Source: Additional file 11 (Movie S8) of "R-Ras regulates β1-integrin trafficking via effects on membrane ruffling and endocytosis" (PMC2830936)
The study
The authors use fluorescently tagged proteins, labelled antibodies, R-Ras mutants and siRNA in cultured cells to ask how R-Ras relates to the plasma membrane and to the adhesion receptor β1-integrin.

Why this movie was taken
To watch β1-integrin directly in living cells, in a second cell system besides Cos-7. NMuMG cells (normal mouse mammary gland epithelium) stably express GFP-β1-integrin (green, reports where the tagged integrin is). The caption mentions no siRNA or drug, so these appear to be the control cells. Single panel, widefield epifluorescence, deconvolved with a no-neighbors algorithm. Images were taken 30 s apart for 30 min (60 frames). No clock or scale bar is visible in the frames supplied, and the scale is not stated. A separate file is an inset view; the file number points to this being the main movie, but the frames show only part of a cell.

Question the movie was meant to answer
Where is β1-integrin in the living cell, and how do its distribution and the cell edge behave over time?

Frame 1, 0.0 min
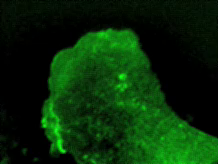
This mammary epithelial cell grips its substrate through β1-integrin, a transmembrane receptor that pairs with an α subunit, binds matrix outside and couples through talin and other adaptors to actin inside. In migrating cells generally, actin polymerisation pushes the edge out, new integrin adhesions anchor it, and endocytosis and recycling return receptors to the surface. R-Ras is known to promote integrin activity. This apparently unperturbed cell should show where the receptor normally sits and how it moves as the edge advances or retracts.

At the start, the cell holds out a broad, lobed, lamella-like extension. GFP-β1-integrin spreads across its surface and is richer in a band behind the distal margin, where short patches could be young adhesions or small membrane folds. Along one flank, the integrin signal forms a bright, convoluted ridge inside a thin fringe, probably a ruffle; stacked membrane would brighten it in widefield without any real concentration of receptor. The opposite flank is smooth and concave, as expected of an edge under tension. Deeper in, the cell carries a cluster of bright puncta, probably endosomes holding internalised integrin, and scattered smaller ones. One frame cannot show which margins are protruding or whether these puncta travel.

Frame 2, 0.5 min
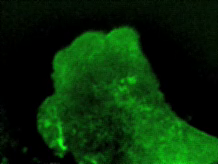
The cell is remodelling its edge one stretch at a time. Within 30 s the ruffled flank spreads outward into a smooth, rounded lobe, while the margin just distal to it draws back slightly. Actin polymerisation, probably Rac- and Arp2/3-driven, would push out one such patch while its neighbour yields to tension. The upper part of the integrin-rich ridge fades as this lobe spreads and its lower part persists, which supports a membrane fold partly flattening out rather than a stable adhesion. GFP-β1-integrin already fills the new lobe without lining its rim, so the receptor probably arrives with the plasma membrane itself; delivery by vesicles is not needed to explain this.

At the distal margin, a notch now separates two lobes, one of them slightly advanced, and the short bright patches there have largely gone, which favours transient folds over maturing adhesions. Deeper in, the bright puncta have rearranged, consistent with mobile endosomes, although 30 s sampling cannot link individual ones with certainty.

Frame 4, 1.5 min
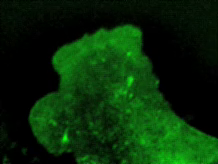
The cell keeps pushing out its flank lobe while the margin beside it retracts, so protrusion and retraction remain local. The lobe advances over the full minute with a smooth, rounded front, and the notch above it deepens as the neighbouring edge pulls in. Sustained, branched actin assembly would explain this growth; a pressure-driven bleb is possible but usually expands faster, then stalls.

Behind the lobe, the integrin-rich ridge shortens into a compact, tapered body lying farther from the advancing rim. This extends the earlier idea of flattening: part of the fold probably gathers inward as a collapsing ruffle, perhaps becoming a macropinosome, though no ring-shaped vesicle is visible. An adhesion sliding inward is less likely, but not excluded.

Distally, one corner edges forward while part of the adjacent lobe draws back, leaving a ragged margin. GFP-β1-integrin still fills the lamella, and the deeper puncta regroup and one elongates, consistent with moving or tubulating endosomes.

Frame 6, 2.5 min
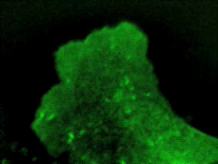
The flank lobe has stalled and begun to yield, while the cell's distal front pushes out again. The lobe's rounded front draws back slightly and becomes angular, with a pointed corner; only its shoulder beside the notch still fills outward. Weaker actin assembly, or tension between uneven anchor points, would explain this. A diffuse GFP-β1-integrin patch appears just inside the retreating rim, then sharpens into a streak leading toward the corner. Young adhesions under load could look like this, but so could membrane buckling into a ruffle, and a neighbouring curved streak reorients within a minute, which favours mobile membrane there.

Distally, the margin advances as scalloped lobes, most clearly at the corner farthest from the flank lobe, again without an integrin-lined rim.

The tapered body rounds up, then becomes two-lobed and shifts slightly inward, more like a membrane compartment than an adhesion. The large deep punctum also rounds before giving way to several smaller ones, perhaps by endosome fission, although movement out of focus is possible.

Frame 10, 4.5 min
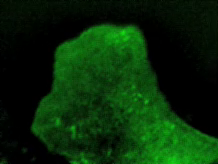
The cell is evening out its outline: it fills the notch between its distal extension and flank lobe while prominent edges on either side draw back. The notch is almost erased by 4.0 min, as the distal extension's side pushes out and the flank lobe's shoulder retracts. By 4.5 min the shoulder fills out slightly again and the middle of the distal front bulges forward. Local actin assembly balanced against membrane and cortical tension would produce this shifting pattern.

As the distal tip recedes, GFP-β1-integrin brightens there, forming a streak against the rim at 4.0 min, then a patch of puncta just inside it. The streak resembles a ruffle folding back, although clustered receptor or new adhesions remain possible.

The flank streaks give way to a compact spot farther inside. The two-lobed body becomes branched, then rod-like, favouring a tubulating compartment; because it now barely moves, an adhesion is not excluded. The deep cluster disperses into smaller puncta, probably endosomes.

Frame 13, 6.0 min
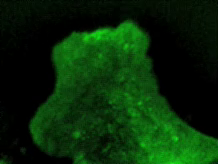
The cell now splits its distal front: both corners push out while the stretch between them gives way. The corner near the concave flank builds a pointed lobe, and small scallops break that formerly smooth edge, so actin-driven protrusion probably reaches even there. The opposite corner swells until 5.5 min, then slips back slightly, leaving a fresh indentation above the flank lobe.

As the middle of the front recedes, GFP-β1-integrin brightens first as a broad band, then as a compact ridge against the rim. This repeats the earlier link between retreat and brightening and supports a ruffle folding back, though receptor clustering at adhesions could contribute.

The flank lobe loses its pointed corner and fills out along its lower side, suggesting protrusion has resumed there. Its inner spot disappears by 5.0 min. The rod fades, then shortens into a round spot slightly farther inside, further favouring a membrane compartment over an adhesion. The tip's puncta pass through short streaks to rounded spots while moving steadily toward the cell body as the lobe advances the other way. Folds or new endosomes carried by retrograde actin flow could do this; the short streaks could also be sliding adhesions.

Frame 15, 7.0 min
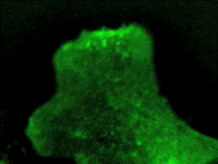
The cell has moved the activity of its distal front sideways. The pointed lobe beside the concave flank loses its tip but broadens laterally, erasing the scallops below it, while the opposite corner pulls back and leaves a step. Protrusion probably shifts to a new stretch as tension shortens the old one.

By 7.0 min the GFP-β1-integrin ridge has resolved into a bright rim band with a row of short patches behind it, some elongated across the edge. That alignment makes load-bearing young adhesions more plausible here than before. The two clearest patches, however, seem to have slipped inward over 30 s while the rim held, so folds carried rearward by actin flow, or sliding adhesions, remain possible. Tiny spikes on the rim could be filopodia or retraction fibres.

The bright spot behind the lobe moves inward over both intervals, as an endosome might. The flank lobe advances modestly, its rim brightening as it does, so brightening does not always mean retreat. Its inner round spot stays put but grows a tail, consistent with a tubulating compartment.

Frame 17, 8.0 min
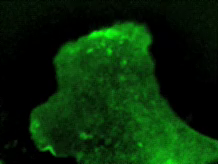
The cell carries a whole row of integrin-rich patches inward from its distal front while the rim there stays largely in place. The three clearest patches all move toward the cell body over both intervals, and the one nearest the flank lobe turns from lying across the edge to nearly parallel with it. That weakens my earlier leaning toward load-bearing adhesions. Folds or newly internalised membrane swept back by retrograde actin flow fit better, although sliding adhesions remain possible. Fainter patches now lie between them and the rim, so the front may still be feeding this flow.

The rim loses its small spikes, and its GFP-β1-integrin band contracts into a thicker ridge, probably another gathering fold. The corner beside the concave flank holds still until 7.5 min, then advances by 8.0 min as a notch appears beneath it.

The flank lobe retracts, and a thin, kinked integrin line sharpens along its lower edge as that edge pulls in, again suggesting folding membrane. The tailed inner compartment shifts slightly inward, making a fixed adhesion less likely.

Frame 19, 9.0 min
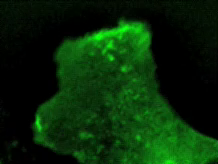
The cell is now feeding integrin-rich membrane into its inward flow from the distal rim. By 8.5 min the inner part of the GFP-β1-integrin ridge has pulled away as a new patch, and by 9.0 min this has moved inward and become elongated and branched. The two brightest older patches move inward too, while the one nearest the flank lobe slows and fades. This strengthens the case for folds or internalised membrane carried by retrograde actin flow, though sliding adhesions remain possible. A faint deeper punctum may instead move outward to meet one patch, as a transported endosome could.

The corner beside the concave flank bulges forward by 8.5 min, filling the notch beneath it, then draws back, leaving a small knob as the integrin band extends along it. The flank lobe retracts steadily through both intervals; its lower integrin line fades and a sharp new one forms inside its outer fringe. Both repeat the link between retreat and folding. The tailed compartment stays put but becomes more diffuse.

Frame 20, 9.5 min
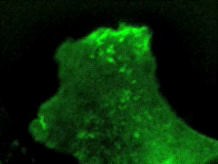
The cell keeps releasing integrin-rich membrane from its distal rim and starts a new bulge beside a retreating corner. A short projection on the inner side of the GFP-β1-integrin ridge at 9.0 min is now a separate patch. The branched patch moves inward and compacts, apparently leaving one arm as its own spot, while the deepest patches barely move. That slowing fits retrograde actin flow weakening away from the edge, though sliding adhesions remain possible.

The corner beside the concave flank recedes as integrin brightens along its side, but the bulge advances with bright oblique streaks behind it. Integrin brightening therefore marks active, probably folding membrane, whether the edge is gaining or losing ground.

The flank lobe pushes out a small rounded bulb while the margin above it retracts and the sharp integrin line shifts inward. Local actin assembly or a small bleb could produce this. The tailed compartment now appears as two spots, perhaps through fission.

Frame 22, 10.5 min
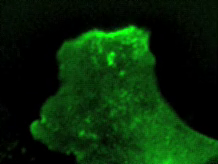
The cell is gathering its distal rim into one continuous integrin-rich band while its inward-moving patches run together. By 10.5 min the ragged front of bulges and oblique streaks becomes a smooth GFP-β1-integrin line, the middle of the front dips in, and the bulge shifts toward the corner beside the concave flank. A long fold drawn taut would explain this, though receptor enrichment cannot be excluded.

Behind the rim, the formerly branched patch catches up with its slower, deeper neighbour by 10.0 min, and they then look like one elongated body. This supports inward flow slowing away from the edge; true membrane fusion remains unproven. A smaller patch moves inward and fades, and several others dim, as dispersing folds or vesicles leaving focus might.

At the flank lobe, the bulb narrows and its rim brightens, suggesting membrane crumpling as it shrinks, while the integrin line beside it contracts to a spot. A faint bridge again joins the inner compartment's two spots, weakening my suggestion of fission.

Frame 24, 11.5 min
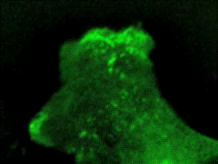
The cell restarts protrusion from its gathered distal rim. The taut GFP-β1-integrin band first breaks into two arcs meeting at an inward cusp by 11.0 min, then scalloped lobes push beyond them. One arc is left behind the new, dimmer edge, as expected if fresh actin-driven membrane extends past a fold, though an integrin-rich adhesion zone could look similar. The corner beside the concave flank swells, with a notch beneath it and a thin spike nearby, while the opposite corner recedes slightly.

Small patches line up behind the rim, suggesting that inward feeding continues. The elongated body resolves into a rod and a separate round spot, so its two parts probably met without fusing.

At the flank lobe, the bulb crumples further, then loses its neck as a broad integrin-rich crescent fills the tip and the shoulder above pulls straight. Retraction bunching membrane there would explain this, with renewed ruffling possible. The inner compartment's bridge is lost again, so its fission remains unresolved.

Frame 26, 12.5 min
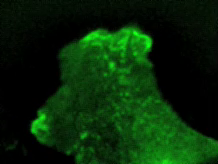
The cell's renewed protrusion stalls and its distal margin folds again. The two lobes settle to either side of a shallow dip, and the dim outer membrane at the corner beside the concave flank pulls in slightly as a sharp GFP-β1-integrin line forms around it. Together with the deepening notch below, this suggests a ruffle curling back. By 12.5 min a dark radial cleft divides the integrin-rich folds behind this lobe. It may be a groove between two membrane sheets, though deconvolution can exaggerate dark gaps beside bright structures. The opposite corner recedes and slopes.

Behind the rim, the rod becomes hooked at 12.0 min, then a compact spot slightly deeper, while fainter patches form a column toward the cell body. Such rapid reshaping fits membrane carriers or collapsing folds better than stable adhesions.

At the flank lobe, the integrin crescent crumples into a loop around a dim centre as the tip draws in slightly. A ruffle closing into a macropinocytic cup could look like this, but so could a simple curled fold; no internalised vesicle is resolved.

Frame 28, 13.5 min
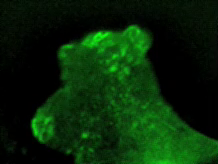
The cell is breaking up its distal integrin band into separate folded pockets and bunching more membrane behind it. The arc nearer the flank lobe sharpens against the rim at 13.0 min, then sits just inside it as a narrow loop around a dim centre. The lobe beside the concave flank loses its bright GFP-β1-integrin outline and the dark cleft, and a fainter curl appears in a small rounded knob at its top. Ruffles curling back would produce both loops, and they could be macropinocytic cups, but neither visibly closes off a vesicle.

Behind them, the column of patches gives way to a cluster of coarse, rounded bodies. The brightest creeps inward, consistent with slowing retrograde flow. The opposite corner, which had been drawing in for several minutes, now swells slightly and gains an integrin-lined rim, so ruffling probably spreads there.

At the flank lobe, the shoulder fills out and the loop opens into a mesh of integrin lines around several dim gaps. This favours crumpled membrane over the single closing cup I suggested. The inner compartment rounds up in place.

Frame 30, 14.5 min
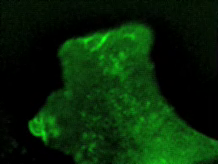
The cell resumes protrusion at both distal corners while the middle of the front draws in slightly, leaving a smoother, sloping margin. Beside the concave flank, the knob's curl gives way to a short GFP-β1-integrin line near the rim at 14.0 min. By 14.5 min dimmer membrane extends beyond this line as a broad lobe, probably driven by new actin assembly past an old fold. The loop nearer the flank lobe opens into two separate bright lines, which favours folded membrane over a closing macropinocytic cup.

Behind the front, the coarse bodies dim and run into a branched cluster. One looks ring-like at 14.0 min, as a macropinosome might, but does not persist.

At the flank lobe, the mesh gathers into a small, integrin-rimmed bulb with a sharp line across its base, while looser patches behind it drift toward the cell body. Crumpled membrane partly re-inflating at the tip, with older folds swept inward by retrograde flow, would explain this; a small bleb is possible. The long-followed inner compartment loses more than half its contrast at 14.0 min but stays in place as a faint spot, with a new bright punctum just deeper. It may have shed membrane, or lost contrast through focus.

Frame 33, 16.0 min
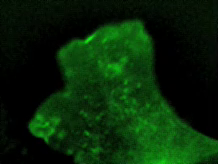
The cell pushes the half of its distal front beside the concave flank past its old folds, leaving one taut integrin line at the junction between two lobes. By 15.0 min dim membrane has advanced beyond the oblique inner GFP-β1-integrin line, which thins and by 16.0 min is only a short stub. The rim line nearer the flank lobe first contracts to a patch, then sharpens at the cusp as the margin on its concave-flank side advances and the lobe on its other side draws back. Actin-driven membrane unfolding past a lagging fold would explain this; an adhesion pinning the cusp is also plausible. Beside the concave flank, the corner's tip advances while its outer shoulder draws in, making it angular.

The branched cluster gathers into one compact mass but scarcely moves inward, again suggesting weak flow at this depth. Deeper puncta stand out in a loose column, probably endosomes.

At the flank lobe, the bulb collapses into a bright line at 15.0 min, then broadens into a rounded lobe with a dimmer mesh, while the shoulder above fills out. Protrusion has probably resumed there, spreading the crumpled membrane, while a patch behind the mesh keeps drifting inward. The faint inner compartment brightens again in place by 15.0 min.

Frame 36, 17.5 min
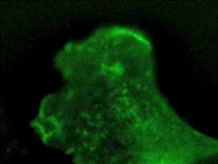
The cell draws in the corner beside its concave flank and gathers that margin into a new integrin-rich arc. The angular tip blunts by 16.5 min as GFP-β1-integrin brightens just inside it. A short line then joins a fainter band along the front, and by 17.5 min they form one smooth arc inside a dim fringe. This repeats the earlier rim gathering and suits a ruffle curling back, though receptor enrichment remains possible.

The line at the cusp broadens, tilts across the edge and vanishes by 17.5 min, leaving only faint patches behind the margin. This brief life weakens my suggestion of a pinning adhesion.

Deeper in, the compact mass becomes a round body joined by a thin bridge to a smaller spot, as a tubulating compartment might, and still hardly moves inward.

At the flank lobe, protrusion continues only at the upper shoulder, which rounds out toward the notch and gains an integrin-lined rim. The waist below it and the lobe's tip draw in, so the renewed protrusion I proposed is partial. The mesh opens into a clear loop at 17.0 min, cup-like, then buckles without visibly sealing.

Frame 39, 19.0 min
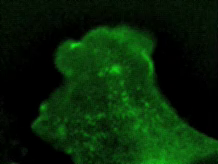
The cell breaks up its integrin-rich arc and pushes both distal corners outward again. By 18.0 min the GFP-β1-integrin arc has split into a patch and a streak. By 18.5 min dim membrane extends past the streak, which by 19.0 min lies farther back, along the concave flank. Actin-driven protrusion overtaking a mobile fold would explain this better than a fixed adhesion.

The opposite corner swells into a rounded lobe as integrin brightens beside it, first as a spot, then as a line at the new cusp. A cusp line thus recurs between bulging lobes, supporting membrane folding there, though brief pinning is possible.

Deeper in, the round body shortens its bridge and sits apart from small spots by 19.0 min, perhaps by fission, still without clear inward travel.

At the flank lobe, the shoulder retracts and its bright rim shrinks to a spot. The loop shrinks and separates from the tip as a smaller ring farther inside at 18.0 min, then is gone by 18.5 min, leaving only a diffuse patch. A macropinosome pinching off and moving out of focus could look like this, and so could a fold that loosens as it drifts inward; 30 s sampling cannot decide.

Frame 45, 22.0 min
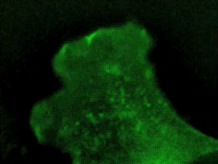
The cell spreads its crumpled flank lobe into a broad, smooth protrusion while its distal front overtakes another fold. At the flank lobe, a GFP-β1-integrin line between two small bulges sharpens at 19.5 min, then breaks up by 20.5 min as the shoulder fills outward. By 21.5 min one rounded lobe replaces both bulges, with integrin brightest along its lower rim. Actin-driven protrusion probably unfolds stored membrane here, so folding looks reversible.

Distally, the cusp line persists to 20.0 min, then lies behind the margin as the cusp fills, and fades by 21.5 min. A new integrin streak on the straightened rim becomes Y-shaped at a fresh shallow cusp by 22.0 min. Such turnover again favours folds over lasting adhesions, though brief pinning remains possible.

Beside the concave flank, the streak survives until 21.0 min, then shrinks to a spot as a notch deepens above it. Deeper in, the round body loosens into a diffuse cluster almost in place, as a dispersing compartment might.

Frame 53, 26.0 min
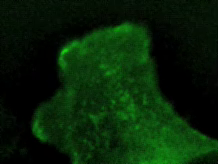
The cell first pushes out the distal corner nearest the flank lobe, until about 24.0 min, then draws it in sharply. The Y-shaped GFP-β1-integrin streak first lengthens along the rim, then by 23.5 min bends inward and lies as a hooked line behind a broad band of brighter membrane. The front becomes scalloped around it, and by 25.5 min the hook is gone. Such bending and dispersal fits a fold left behind by an advancing edge better than a lasting adhesion.

The advancing corner sharpens to a point by 24.0 min, then retracts and rounds off as integrin gathers into a bright arc around it, probably membrane bunching into a ruffle. Beside the concave flank, the corner draws in until 23.0 min and then recovers, while protrusion fills the notch and the nearby integrin spot fades.

The flank lobe reaches its broadest at about 23.0 min; its shoulder has yielded by 24.0 min and integrin brightens along its lower rim, so folding resumes with retraction. Deeper in, the cluster I thought was dispersing instead condenses into short streaks almost in place, so it may be a reshaping endosomal compartment.

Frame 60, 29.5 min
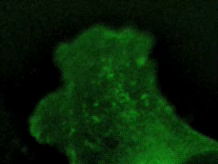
The cell spreads its gathered rims back into protrusion, one corner at a time. At the distal corner nearest the flank lobe, the GFP-β1-integrin arc straightens into a taut line at 26.5 min while the corner is still drawing in. It lies inside a dim fringe by 27.0 min and is gone by 28.0 min, as the corner advances into a broad lobe. New actin assembly passing and unfolding a ruffle would explain this; rapid adhesion disassembly is less likely but not excluded. The flank lobe's bright lower rim likewise broadens and fades as that lobe enlarges.

By 29.5 min the edge is uneven again: the corner narrows to a knob, the adjacent front bulges, and the fading distal integrin line lies at a new cusp. Beside the concave flank, the corner pulls back from the front until about 27.5 min, then pushes sideways, and integrin gathers in a compact patch at the notch beneath it, perhaps bunched membrane or a brief anchor.

Deeper in, puncta stand out more clearly, some in a ring-like cluster, probably endosomes, though focus may contribute. Over the movie, rim integrin repeatedly gathers and disperses within minutes, mostly as mobile membrane would.

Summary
This mammary epithelial cell carries β1-integrin over its whole visible surface and keeps remodelling its edge locally, probably through actin-driven protrusion opposed by membrane and cortical tension. The flank lobe spreads from a ruffled margin in the first 1.5 min, yields, and reaches its largest extent at about 7.0 min. It then retracts and crumples into integrin-rich bulbs and meshes (about 9.5–17.5 min), and re-spreads smoothly by 21.5 min. The distal front alternates between dim, advancing lobes and bright GFP-β1-integrin ridges, clearest as a continuous band at 10.5 min and a short cusp line at 16.0 min. From about 4 to 14 min, patches leave the distal rim, move inward and then slow and bunch. Folds in the flank lobe do the same, first from the opening ruffle and again during the crumpling. Retrograde actin flow would explain both. Deeper puncta regroup throughout and are probably endosomes. The concave flank changes least, except near its distal corner, but a margin facing it comes into view near the cell body and recedes, so the visible neck there narrows by roughly 40% from 8.0 min to the end. The distal front gains a little ground in the first 6 min and none afterwards, so the cell explores more than it migrates. The signal falls steadily by about 30%, probably mainly from bleaching.

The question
The movie answers this partly. β1-integrin lies diffusely over the lamella, in transient ridges and patches at active margins (6.0, 10.5 and 16.0 min), and in deeper puncta (0.0, 16.0 and 29.5 min). The edge protrudes and retracts in patches, and rim integrin gathers and disperses within minutes. Brightening goes with retreat only weakly: stretches of front that retract fast brighten about twice as often as those that advance fast, and bright rims also occur during advance. New lobes usually lack a bright rim at first, so enrichment is not required for protrusion. Widefield imaging without a membrane marker cannot separate receptor clustering from folded membrane, and 30 s sampling cannot establish endocytosis or recycling. The movie contains no test of R-Ras.

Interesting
First, sharp integrin lines recur at cusps between lobes (16.0, 19.0 and 22.0 min). They could be lagging folds or brief pinning adhesions. I am confident they recur, but only moderately favour folds. TIRF imaging with a membrane dye and tagged paxillin would distinguish them.

Second, the inward-moving material slows with depth at two separate margins. The best-followed distal patches travel at a similar, steady pace until about 8–9 min, then slow at least threefold and collect in a body that hardly moves after 15 min. The flank lobe's opening ridge contracts and slows in the same way into a compartment that can still be followed beyond 15 min. In other spreading cells, fast lamellipodial flow gives way to slower lamellar flow along the line of outermost adhesions (PMC2535565), so this depth may mark that boundary. The slowing is clear, the boundary a moderate guess. Faster imaging with F-actin speckles and paxillin, plus Arp2/3 or myosin II inhibition, would test it. Integrins are known macropinosome cargo (PMC8236918), so extracellular dextran would show whether any patches are macropinosomes.

Third, the flank lobe crumples and later spreads smoothly in almost the same place (16.0 versus 21.5 min). Folded membrane might be a local reserve for re-protrusion, but the loop leaves the tip and is lost by 18.5 min, and patches drift inward before the lobe re-spreads. Much of the folded membrane may therefore have been removed or flattened first. The sequence is clear, the reserve speculative. Membrane-tension measurements, or blocking exocytosis while following a membrane marker, could separate unfolding from vesicle delivery.

